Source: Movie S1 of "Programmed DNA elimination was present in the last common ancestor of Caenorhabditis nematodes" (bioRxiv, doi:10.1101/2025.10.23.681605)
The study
The authors compare the genomes of Caenorhabditis species using long-read and chromatin-contact sequencing, and use DNA FISH and live imaging in C. auriculariae to ask whether all cells of the early embryo, germline and somatic, carry the same DNA.

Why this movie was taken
It is part of the basic description of chromosomes during early cell divisions, and is paired with a second movie that starts at the 8-cell stage. The embryo is from a transgenic strain (SA1864) expressing GFP fused to histone H2B under the ubiquitous eft-3 promoter; GFP marks chromatin, shown here as white on black. No treatment is described. Single panel, one embryo, starting at the 4-cell stage. Spinning-disc confocal, 60X objective, Z-stacks with 1 µm steps every 1 min; how the stacks were combined for the movie is not stated. The printed clock runs from 0 to 39 min. The scale bar is unlabelled; it is 10 µm in the matching figure. Individual cells are not labelled. The matching figure marks polar bodies.

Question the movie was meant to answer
How do the chromosomes look and behave as the cells of a 4-cell embryo divide, and is this the same in every cell?

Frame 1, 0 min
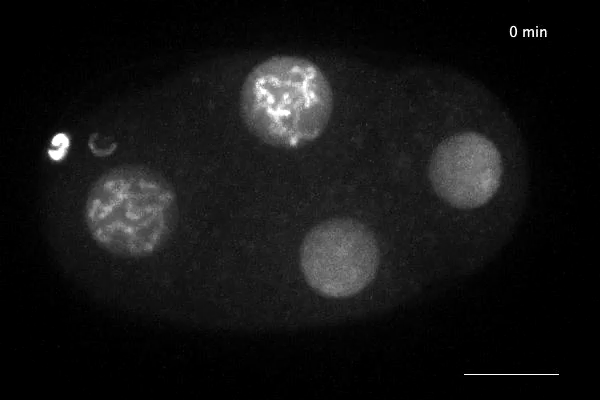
This four-cell *C. auriculariae* embryo holds three somatic founder cells and one germline precursor, and histone H2B-GFP reports how each packs its DNA. The cells are unlabelled, but by analogy with *C. elegans*, and taking the polar bodies (a compact bright one and a dim crescent) as the anterior end, the nucleus beside them is probably ABa, the one at the upper side ABp, the one opposite it EMS, and the posterior one P2, the germline cell. In *C. elegans* the AB daughters divide first, then EMS, then P2, because asymmetric divisions give AB cells more mitotic activators and a weaker replication-checkpoint delay. Nematode chromosomes are holocentric, attaching to the spindle along their length. Some other nematodes, such as *Ascaris*, discard DNA from somatic precursors in early cleavages, so the movie can test whether any cell handles its chromosomes differently.

The two presumed AB cells are already in prophase. Their chromatin has condensed into threads inside still-round nuclei about 9–10 µm wide, and ABp looks further along, with thicker, brighter strands. EMS and P2 hold smaller nuclei with nearly uniform H2B, so they are still in interphase, probably finishing replication. No chromatin lies outside the nuclei except the polar bodies.

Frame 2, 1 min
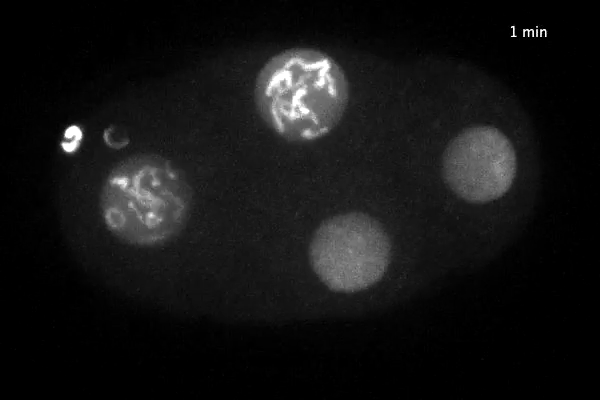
The presumed ABp cell is moving quickly through prophase. Within one minute its grainy strands have become thick, continuous, bright cords, many lying near the nuclear edge, with emptier nucleoplasm between them. This is probably condensin compacting the replicated chromosomes as Cdk1 activity rises; in *C. elegans*, condensin II does this inside the nucleus, while condensin I stays in the cytoplasm until envelope breakdown [PMC4521082]. The envelope still seems to be a working barrier, because unincorporated H2B-GFP stays inside a sharp, round outline.

ABa is following the same course but lags: its fine, widespread mesh has resolved into fewer, more distinct strands, still thinner and dimmer than ABp's. A small ring about 2 µm across at its edge is probably a curled chromosome or chromatin around a nuclear body; one time point cannot tell. EMS and P2 remain uncondensed, so the lag between AB and the other cells persists; P2 carries only a faint brighter patch on its posterior side. No chromatin has left any nucleus.

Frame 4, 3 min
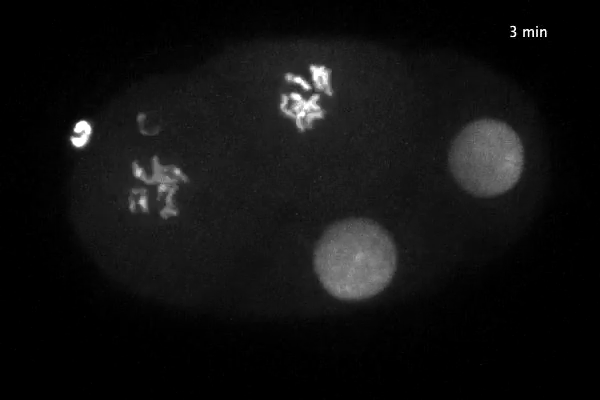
Both presumed AB cells have gone through nuclear envelope breakdown and into prometaphase, nearly together. Unincorporated H2B-GFP, confined to a round nucleus at 1 min, drained out as the chromosomes resolved into separate rods and is now gone, having probably diluted into the cytoplasm as the barrier failed. ABa leaked slightly sooner: by 2 min it had lost about two-thirds of this pool and ABp about half. Its earlier lag has therefore closed or reversed, and its dimmer chromatin was a poor measure of stage that may partly reflect depth. The chromosomes, once spread over about 9 µm, have gathered into groups about 6–7 µm across, probably as microtubules capture their holocentric kinetochores. Neither cell has a flat metaphase plate yet, and no stray fragments are visible.

ABa's small ring did not persist, which favours a curled chromosome.

EMS shows faint graininess, perhaps the start of condensation; P2 is unchanged, with its faint posterior patch. The dim polar body has shifted inward, from about 4.5 to 7 µm from the compact one, perhaps carried by the cell surfaces or being engulfed, which H2B cannot distinguish.

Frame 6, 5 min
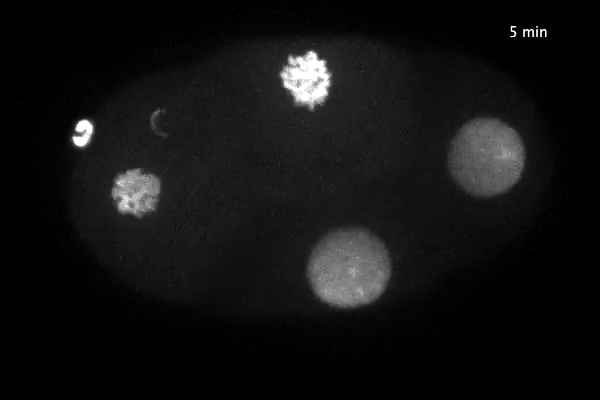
Both presumed AB cells have brought their chromosomes together, probably onto metaphase plates seen end-on. The loose rods became compact, scalloped discs about 5–5.5 µm across. In *C. elegans*, AB-daughter spindles start roughly left-right, so a side view would show such plates face-on; a single view cannot exclude a late-prometaphase ball. Outlying chromosomes joined each group, ABa's last small piece included, so no fragment remains apart.

The long rods have merged into a cluster edged with short, narrow projections. These are most simply the ends of chromosomes that are further compacted, rotated and overlapping. Breakage is less likely: in the companion 8-cell movie, somatic chromosomes are already short and numerous inside the intact nucleus and then leave bright specks near the cell surface, and neither sign appears here. H2B alone still cannot count the chromosomes or exclude small losses.

Each disc moved about 2–3 µm toward the embryo surface, probably as its spindle was repositioned. EMS has gained brighter foci, supporting early condensation. P2 is nearly uniform, and the patch on its posterior side has become easier to see.

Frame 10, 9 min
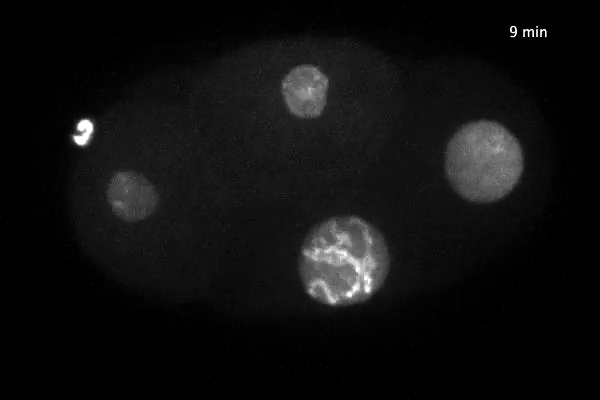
Both presumed AB cells have left mitosis, and their chromatin is decondensing into interphase nuclei. Between 5 and 6 min each disc shrank abruptly to about 4-5 µm, probably as anaphase pulled the sister chromatids apart along the viewing axis. By 9 min the jagged masses had become smooth, rounded nuclei 5-6 µm across, suggesting envelope reassembly. No sister nucleus appears beside either one, so it probably lies above or below, which supports the end-on plate reading. ABa now leads: it is nearly uniform while ABp keeps brighter strands. The dimming fits halved DNA plus decondensation and is not evidence of DNA loss. No stray chromatin is visible, but lagging pieces or bridges along this axis could be hidden.

EMS has entered prophase, its foci resolving by 8-9 min into long, thick cords inside an apparently intact nucleus, much like ABp about eight minutes earlier. P2 remains largely uniform, with its posterior patch persisting. The dim polar body has faded from view, through degradation or movement out of the imaged depth.

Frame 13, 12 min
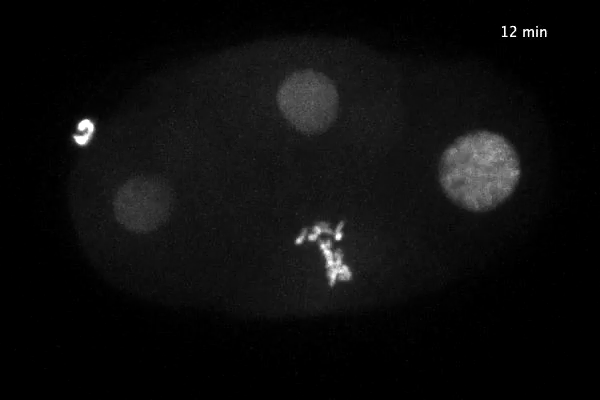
The presumed EMS cell has broken down its nuclear envelope and entered prometaphase. By 11 min it had lost roughly three-quarters of its unincorporated H2B-GFP while rods of 5 µm or more still lined a round space, so the envelope probably became leaky before its scaffold collapsed. One minute later the chromatin had gathered into a T-shaped group about 6-7 µm across, probably by microtubule capture.

EMS also repeats the AB change from long rods to a crowded group within that minute; the few pieces that stand clear are about 2-3 µm long. Recurrence makes a chance viewing angle less likely, but it does not favour breakage: the rods were still long after the barrier began to fail, and the short look appears only once chromosomes crowd together. Compaction, tilt and overlap remain the simpler reading. No piece lies far from the group.

P2 has begun early prophase: its patch flared at 10-11 min, then its whole nucleus became mottled. Its coming rods are the germline comparison.

The AB daughter nuclei are now uniform and have swollen to about 6-6.5 µm, consistent with nuclear import and interphase, probably S phase.

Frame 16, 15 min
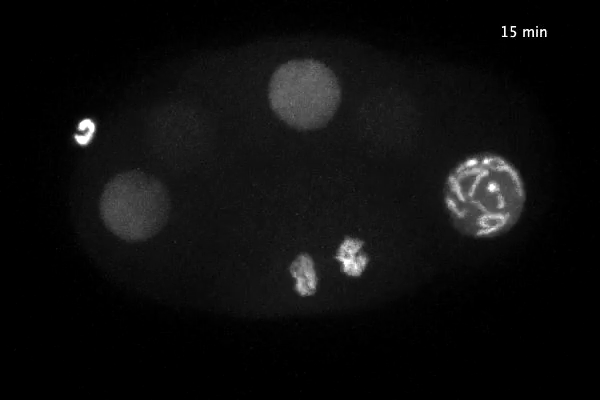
The presumed EMS cell has entered anaphase, about three minutes after its T-shaped prometaphase group. The short pieces packed into a dense, lobed mass by 13-14 min, then split within a minute into two chromatin sets whose centres lie about 5.5 µm apart. Their roughly head-to-tail separation fits the *C. elegans* EMS spindle, which Wnt and Src signals from P2 orient to make MS and E. This side-on division shows what the AB divisions hid: no bridge or lagging chromatin is visible between the sets. Tiny or out-of-plane fragments could be missed, so this does not exclude DNA loss.

P2 has reached mid-to-late prophase, its mottling resolved into long cords, one apparently looped, inside a still-sharp nucleus. Somatic and germline cells therefore share this long-cord stage; P2's prometaphase will test whether its chromosomes also come to look short.

The AB daughters have swollen to about 7 µm. Two very faint discs nearby are probably their out-of-focus sisters, supporting division along the viewing axis.

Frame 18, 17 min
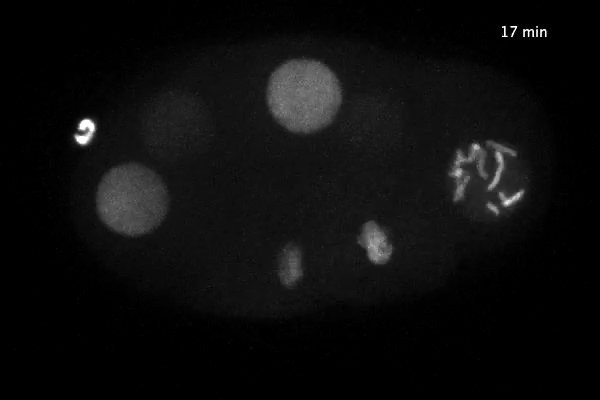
The presumed P2 germline cell is going through nuclear envelope breakdown, about 6 min after EMS. At 16 min most of its unincorporated H2B-GFP still filled a round nucleus; by 17 min about two-thirds has leaked away, while the rods still occupy a nucleus-sized space. EMS passed through the same order at 11 min: the barrier leaks before the chromosomes gather. P2's chromatin forms smooth rods up to about 4-5 µm long plus some of 1-2 µm, which could be short chromosomes or rods seen partly end-on. EMS came to look short only after this stage, so P2's comparison is still open.

The two EMS chromatin sets have moved from about 5.5 to 9 µm apart, faster in the first minute (about 2.5 µm) than in the second (about 1.3 µm), probably by spindle elongation in anaphase B. They have become smoother and dimmer, suggesting that decondensation is starting; the dimmer anterior set may also be leaving focus. No bridge or lagging chromatin is visible between them.

The AB daughters remain uniform and slightly larger, consistent with continuing interphase.

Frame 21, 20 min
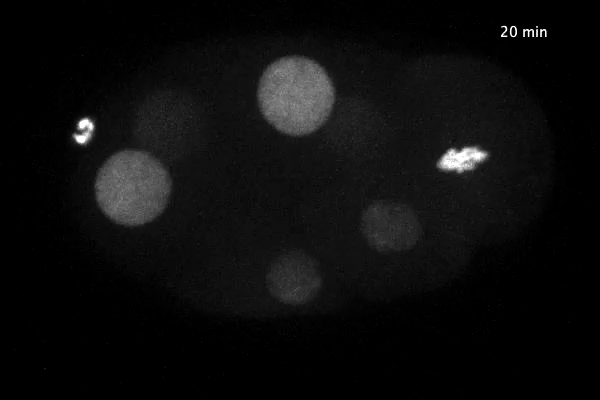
The presumed P2 germline cell has aligned its chromosomes on a metaphase plate, after the same change from loose long rods to a crowded, short-looking group seen in the somatic cells. At 18 min its rods, lately up to 4-5 µm, had gathered, and the pieces that stand clear are about 1.5-3.5 µm long. This answers the open comparison: the short look is not specific to the soma. Breakage now seems unlikely as its cause, because in the companion 8-cell movie P3 goes from long rods to an equally scalloped group without shedding visible fragments. Compaction, perhaps as cytoplasmic condensin I gains access, and overlap explain all the cells. The chromosomes then packed by 20 min into a dense band about 5 µm long and 2.3 µm thick, with no visible stray fragment. This edge-on plate implies a roughly dorsoventral spindle, fitting the *C. elegans* division into C and P3.

EMS's daughters, presumably MS and E, have re-formed round, nearly uniform nuclei about 6 µm wide, probably by nuclear import and decondensation. No micronuclei are visible beside them, so obvious discarded chromatin is lacking, though small or out-of-plane pieces could be missed. The AB daughters remain in interphase.

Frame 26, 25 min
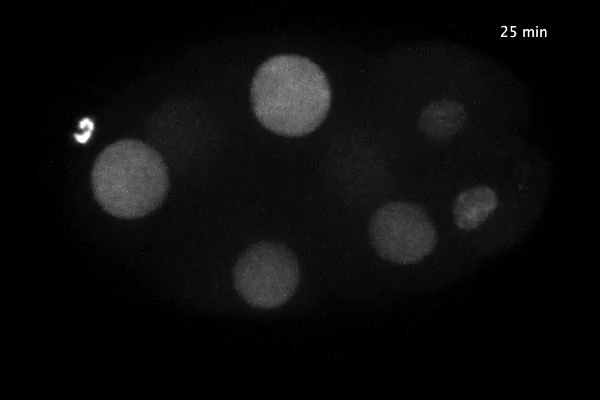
The presumed P2 germline cell has segregated its chromosomes and left mitosis, completing the first germline division in view. Its plate split by 21 min into two parallel chromatin bars, about three minutes after the chromosomes gathered, as in EMS. The bars match in size and in total H2B signal to within a few per cent, so any unequal share must be small. Their broadside separation fits holocentric chromosomes pulled along their length. They moved from about 3 to 7 µm apart in one minute, then slowed and levelled off near 10 µm, probably as anaphase B ended. Short projections between them at 21 min were gone by 22 min, and no bridge or left-behind chromatin is visible. At this resolution, germline and EMS segregation look alike, though small losses could be missed.

The posterior surface indents between the sets, consistent with cytokinesis. By 25 min both form rounded nuclei about 4.5 µm across. The ventral one beside E, probably P3, remains brighter and more textured than presumed C; slower decondensation or depth could explain this.

MS and E nuclei have grown to about 6.5-7 µm, and the AB daughters remain uniform, consistent with interphase.

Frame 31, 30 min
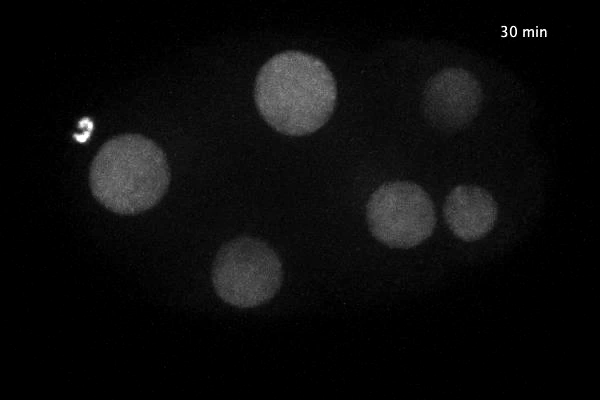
The embryo is now entirely in interphase, with the last two cells to divide, presumed C and P3, rebuilding their nuclei. Both have rounded and swollen from about 4.5 µm, C to roughly 6 µm and P3 to about 5.5 µm, probably through import and chromatin decondensation. C's slightly larger nucleus would fit an unequal P2 division, since nuclear size often follows cell size, but its blurred edge makes the measurement uncertain. C's nucleus has also moved about 2.5 µm dorsally, so the sisters' separation has grown from about 10 to 12.5 µm.

P3 loses its mitotic texture more slowly: from 26 to 29 min one bright patch stays on its E-facing side, then is faint by 30 min. It recalls P2's interphase patch and could be slowly decondensing repetitive chromatin; one H2B signal cannot show whether it is germline-specific. No micronucleus is visible beside either nucleus, so obvious chromatin loss remains unsupported.

The visible AB daughters have reached about 8.2-8.5 µm, a little below their mothers' prophase size, and remain uniform, so condensation has not visibly begun. MS and E have grown slightly, to about 7 µm.

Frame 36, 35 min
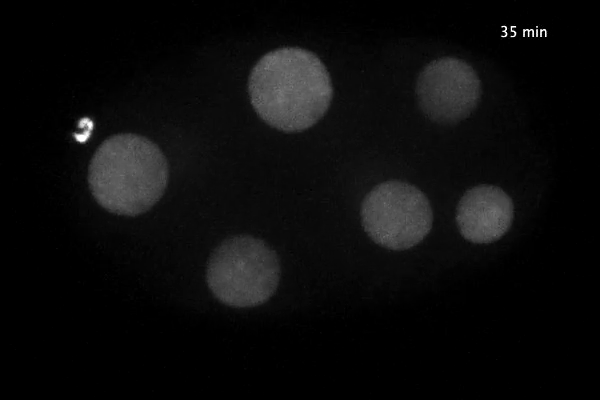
All six visible cells remain in interphase, and only the youngest nuclei are still clearly enlarging, probably through protein import as they replicate their DNA. Presumed C and P3, the last to divide, have grown to about 6.7 and 5.9 µm. P3 remains smaller, which keeps an unequal P2 division likely, though C is still partly out of focus. MS and E have nearly stopped near 7-7.5 µm, and the AB daughters have levelled off at about 8.2-8.6 µm.

P3's nucleus is also moving steadily away from E's, their separation widening from about 7.3 to 9.3 µm, mostly through P3's posterior shift. Microtubule- and centrosome-driven centring within P3 could do this, or a change in cell shape; H2B shows neither. P3's bright E-facing patch has not returned, so it was probably late decondensation rather than a lasting germline domain.

The AB daughters and MS show no change in texture beyond noise, so a size plateau has not yet been followed by visible condensation. No chromatin appears outside the nuclei except the polar body.

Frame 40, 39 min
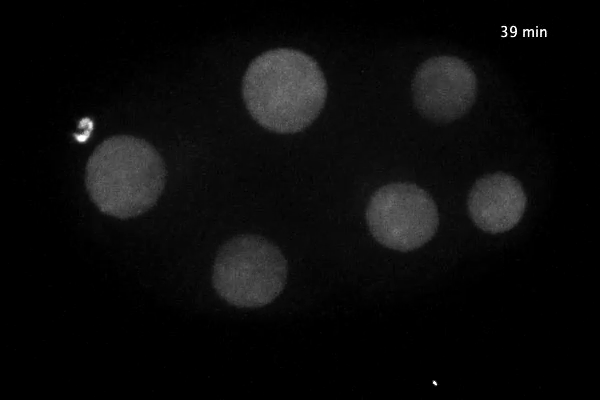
The embryo ends the movie still in interphase, with all six visible nuclei round and nearly uniform. The AB daughters have gone about 33 minutes since anaphase without visible prophase, so their cycle is longer than the roughly 15-20 minutes typical of *C. elegans* at this stage. In the companion movie, the next AB generation likewise shows no prophase for about 30 minutes, so a slow cycle is not peculiar to this embryo. E gains a weak focus on its ventral side from 37 min, barely above the noise, which could be locally compact chromatin.

P3's nucleus moves about 2 µm posteriorly and dorsally, reaching about 10 µm from E's, probably through nuclear centring or cell rearrangement.

Somatic and germline cells thus shared the same course, with rods that stayed long until after envelope breakdown and then packed together. No nucleus shed visible chromatin (the last-frame speck lies outside the embryo), whereas the ejected specks of the 8-cell movie are bright and last for minutes. H2B still cannot establish identical DNA.

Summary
The embryo passed from four cells to eight in asynchronous mitoses, with H2B-GFP reporting chromatin throughout. Identities are inferred from position by analogy with *C. elegans*. The presumed AB cells were in prophase at 0 min, lost their nuclear barrier between 1 and 3 min, formed compact discs at 5 min and probably entered anaphase by 6 min. EMS followed, with envelope breakdown near 11 min and anaphase by 15 min. P2, the germline precursor, came last: long cords at 15 min, breakdown at 17 min, a plate at 20 min and anaphase by 21 min. In each cell chromatin condensed into cords inside an intact nucleus, unincorporated histone leaked out while the rods were still long, and the chromosomes then gathered into a crowded, short-looking group. Condensin, Cdk1 and microtubule capture at holocentric kinetochores probably drive these steps. Daughter nuclei then rounded, became uniform and swelled, probably through protein import. All six clearly visible nuclei were in interphase at 39 min; two AB daughters are probably out of focus.

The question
The movie answers this for what can be seen. All four cells followed the same course: long cords (0-1, 9-10 and 15 min), a crowded group (4-5, 12-13 and 18 min), a compact array and separation. They differed clearly only in timing. EMS (15-17 min) and P2 (21-22 min) separated in side view without lasting bridges, lagging chromatin or micronuclei, and P2's two sets carried equal H2B signal within a few per cent. The AB anaphases ran along the viewing axis, so their segregation was not really seen. The companion 8-cell movie shows what elimination looks like: dividing somatic cells hold many short pieces inside the intact nucleus and leave bright specks near the cell surface, while P3 keeps long rods and sheds nothing visible. None of those signs appears here, so all four cells seem to divide their chromosomes whole, before that loss begins. Similar appearance does not show equal DNA: H2B cannot identify sequences, and small losses could be missed.

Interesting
1. Long rods gave way to a crowded, short-looking group within about a minute or two of envelope breakdown, in soma and germline. Compaction and overlap are the likely cause, since P3 in the companion movie does the same without visible fragments. I am fairly confident. Faster, finer imaging with telomere and paired-locus FISH at the 4-cell and 8-cell stages, or condensin depletion, could confirm that breakage begins only in the later somatic divisions.

2. P2's interphase nucleus carried a posterior patch that flared as condensation began, and P3 kept an E-facing patch until about 29 min. In the companion movie the visible daughter nucleus of P3 also holds bright foci. These could be compact repetitive chromatin, possibly sequence that somatic cells later discard. My confidence is low, because texture also depends on cell-cycle stage. FISH for eliminated repeats with heterochromatin-mark staining in many embryos would test it.

3. At the same degree of histone leakage, EMS and P2 broke down their envelopes about 9 and 15 min after ABa, and the AB daughters then showed no prophase for 33 min. The next AB generation in the companion movie is also quiet for about 30 min, so slow cycles are probably normal for this species under these conditions, though both embryos saw similar light. I am sure of the order, less of the cause. Low-light, temperature-controlled lineaging with PCNA and checkpoint knockdown could test this.

